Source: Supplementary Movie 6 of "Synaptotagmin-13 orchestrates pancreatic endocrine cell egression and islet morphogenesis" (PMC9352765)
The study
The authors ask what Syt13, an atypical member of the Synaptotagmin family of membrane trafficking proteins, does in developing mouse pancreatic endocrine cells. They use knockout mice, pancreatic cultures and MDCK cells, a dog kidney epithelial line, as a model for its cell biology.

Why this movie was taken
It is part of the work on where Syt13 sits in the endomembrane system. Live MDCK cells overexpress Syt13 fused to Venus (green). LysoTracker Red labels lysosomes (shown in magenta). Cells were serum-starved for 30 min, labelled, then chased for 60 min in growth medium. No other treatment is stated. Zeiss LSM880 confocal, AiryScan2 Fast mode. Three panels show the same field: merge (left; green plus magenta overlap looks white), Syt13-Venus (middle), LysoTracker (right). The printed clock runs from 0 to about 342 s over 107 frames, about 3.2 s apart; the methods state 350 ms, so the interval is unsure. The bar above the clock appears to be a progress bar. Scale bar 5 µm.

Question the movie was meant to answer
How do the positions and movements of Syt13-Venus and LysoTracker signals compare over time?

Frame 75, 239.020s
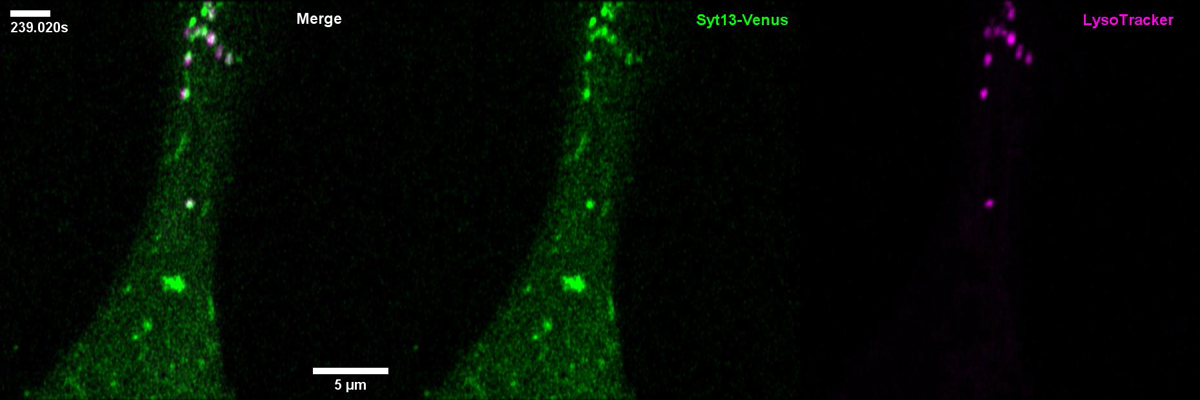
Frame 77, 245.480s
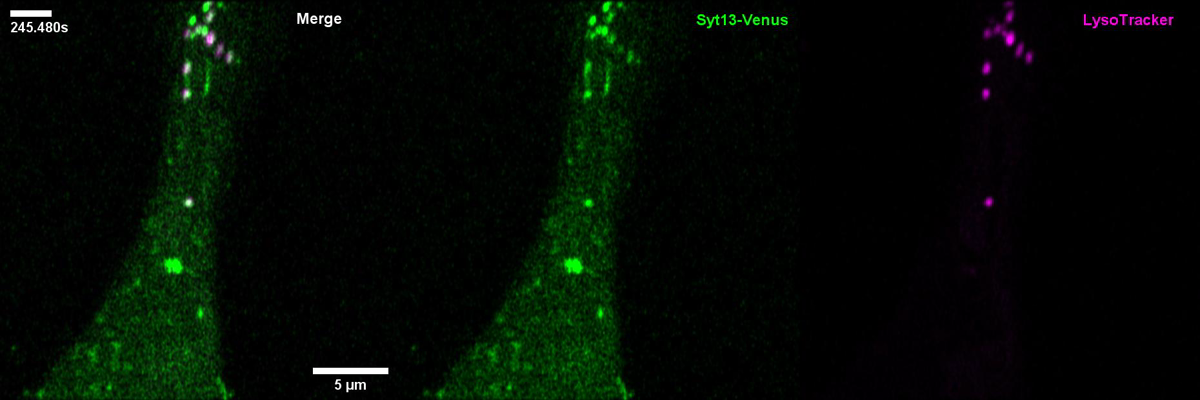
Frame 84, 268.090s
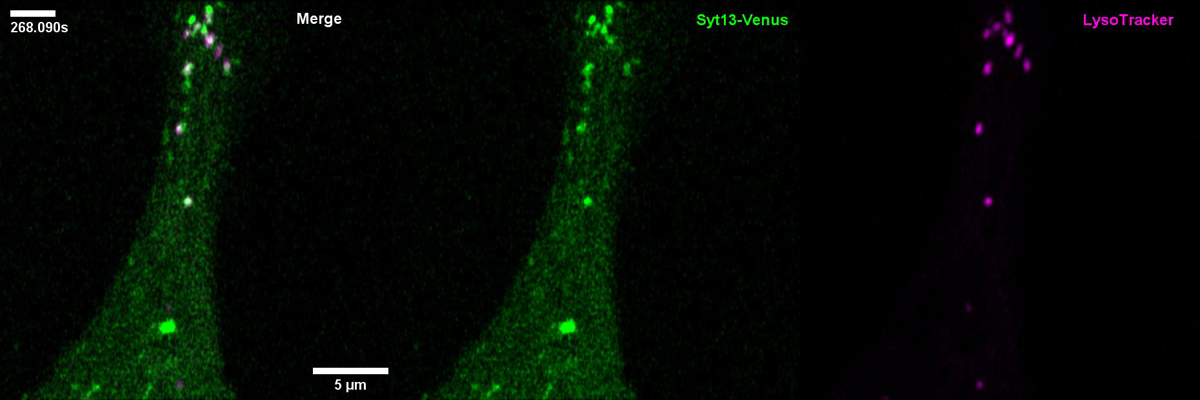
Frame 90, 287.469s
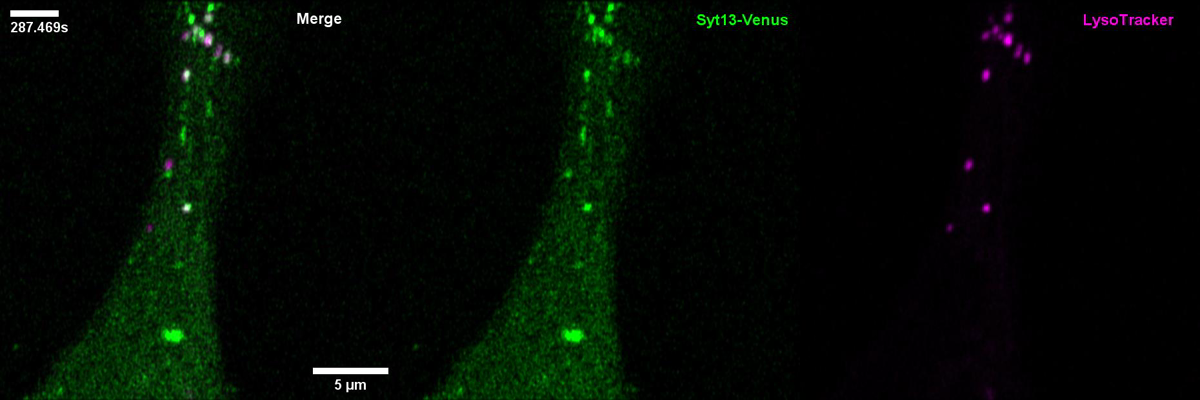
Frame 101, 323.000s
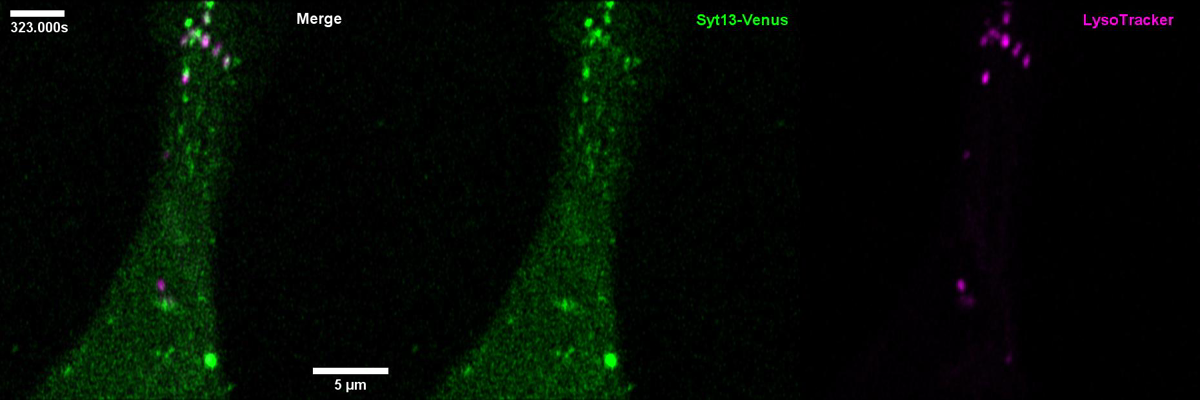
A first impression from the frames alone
A large, reversing Syt13 compartment has variable, very weak LysoTracker signal. Seen: a body over 1 µm wide appears abruptly, holds, reverses at over 1 µm/s by the printed clock, and alternates between ragged-transverse, compact and two-lobed shapes. Its faint LysoTracker is lost in haze at 239 s, clear by 258 s and lost again at 287 s while Syt13 stays bright. Constant bleed-through explains this incompletely, but focus, shape change and Syt13 display saturation remain possible. Inference: a maturing or weakly acidic endosome, a Golgi-derived carrier, a vesicle cluster moving together, or a compartment enlarged by Syt13 overexpression. Most carriers in view are much smaller.

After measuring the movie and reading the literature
Large Syt13 carrier with a small, intermittent acidic spot
In one cell, one large, fast-moving, reversing Syt13 compartment carries a small, weak acid-dye spot that dims whenever the compartment looks broad, by more than simple blur predicts, for a reason this movie cannot settle.

One large Syt13 body, in one cell, does what the first reader described. It is about 0.9 µm across when compact and up to 1.5 µm when broad. It moves in bursts of 1.2-1.3 µm/s by the printed clock, turns back, and leaves and re-enters across the lower image edge. That explains the gap, although its identity across the gap is inferred.

Its LysoTracker signal is weak but real. In 21 of 21 compact frames it exceeds the empty-cytoplasm level; its peak is about a third of the usual punctum. The spot is about as small as an ordinary lysosome, well inside the area of the saturated green body. In nine broad frames, forming two episodes, the signal falls to a median of 8 from 36. It is still above background in six of the nine, so "lost" is too strong.

The failed test comes first among the explanations. I had argued that blur causes the dimming. When compact spots were blurred by the broadening seen in green, all nine broad frames had less dye flux than predicted, and eight of nine had a lower peak. An earlier ragged body also kept its dye in the same file. Blur may contribute, but does not suffice. Nor is the relation graded: within compact frames dye does not follow width.

Bleaching and whole-field focus are excluded by a steady neighbour. Constant Venus bleed-through is unlikely as the only cause, as red is smaller than green, displaced, and varies at similar green; without a Venus-only control, a small bleed-through could account for the dimmest frames. Part of the red-green separation is timing, because red lies between the previous and present green positions of moving objects. Saturation, compression and a single plane prevent a decision between a small acidic part moving out of plane, a separate docked vesicle, a change of object, and a real change in dye or pH. The first of these is my preferred reading, at less than even odds. Cause, acidity and organelle type are all untested.

The source reports mobile Syt13 endosomes, links to EEA1 and Rab5/7/11, and 70% LysoTracker overlap, but in what I read does not discuss this size class or its dye. The nearest paper I opened shows late endocytic organelles of mixed acidity, 22.5% neutral. What remains as new is one example, with no replicate: a large Syt13 body with a two-state weak dye signal. Unsaturated, simultaneous two-channel volumes with Rab5, Rab7 and LAMP1, plus a Venus-only control, would settle it.

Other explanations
(a) Local blur/smear of one object alone: about 15%. For: red dims and broadens with green; predicted values match at 3 of 9 peaks (74, 77, 89, within about 10%). Against: flux below all predictions in 9 of 9.
(b) Real change in luminal dye or pH: about 12%, raised because green flux holds while red falls and blur fails. For: green-to-red ratio changes about 2-fold or more. Against: two-state, shape-linked, recovering in about 10 s; no ratiometric probe.
(c) Constant Venus bleed-through as sole cause: about 3%. Against: red 2-7 counts above surround when broad and 9-17 in most compact frames at similar saturated green; red spot smaller and displaced. No Venus-only control exists, and a faint arc at the bright tubule in frames 17-19 leaves roughly 1% bleed-through possible; such bleed could be all of the signal in the dimmest broad frames.
(d) Display or codec loss of faint diffuse red: about 10%. For: 8-bit compressed file, block artefacts. Against: early ragged body kept peak 11-25 in 11 of 11 measured frames; injected smears survived JPEG recompression at 12-16 peak. The original codec could not be reproduced.
(e) Change of object (different bodies taking turns): about 10%. Position is continuous but 3.2 s sampling and fast steps do not prove identity.
(f) Other: about 5%. Overexpression may enlarge the body under any of these; untestable here.

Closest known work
Nearest opened: PMC5026700: NRK late endocytic organelles range in acidity, 22.5% neutral by DAMP in one experiment, some LysoTracker-negative; kissing between organelles activates hydrolases. Same: mixed acidity among related organelles. Differs: no Syt13, no shape-linked dye change in a single body.
PMC9352765 (source, opened): Syt13 vesicles move on microtubules and overlap LysoTracker about 70%. Left as new: only one example of a large, weakly stained body with a two-state dye signal.
PMC11151095 (opened): RAB7 and V-ATPase assembly regulate endolysosomal pH. PMC6684635 (opened): Syt17 on Golgi and early endosomes. PMC9541707, PMC8620464, PMC7181443 (opened): Syt13 in insulin granules, reporter, neuroprotection; no matching carrier in the passages found.
Abstract only: PMC8635980, PMC8186482 (tethered hourglass late endocytic organelles).

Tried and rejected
Blur alone: failed in 9 of 9 broad frames by flux, 8 of 9 by peak; my first draft gave it too much weight. Graded relation of dye to width: not present within compact frames (rho -0.05). Duplicate or spliced frames: none. Whole-field focus or bleaching: rejected by the control vesicle. Registration error: about 1 px (n=84). Scan-line jitter: row-edge scatter did not separate the shapes. 'Lost' dye: too strong, since 6 of 9 broad frames remain above the null peak. Entry at frame 73: a red spot at about (141, 397) could be the body's earlier lagged position or another lysosome; open. Not runnable: Venus-only control, z-stack, raw unsaturated data, Rab/TGN markers, endogenous Syt13, replicate LysoTracker movie.

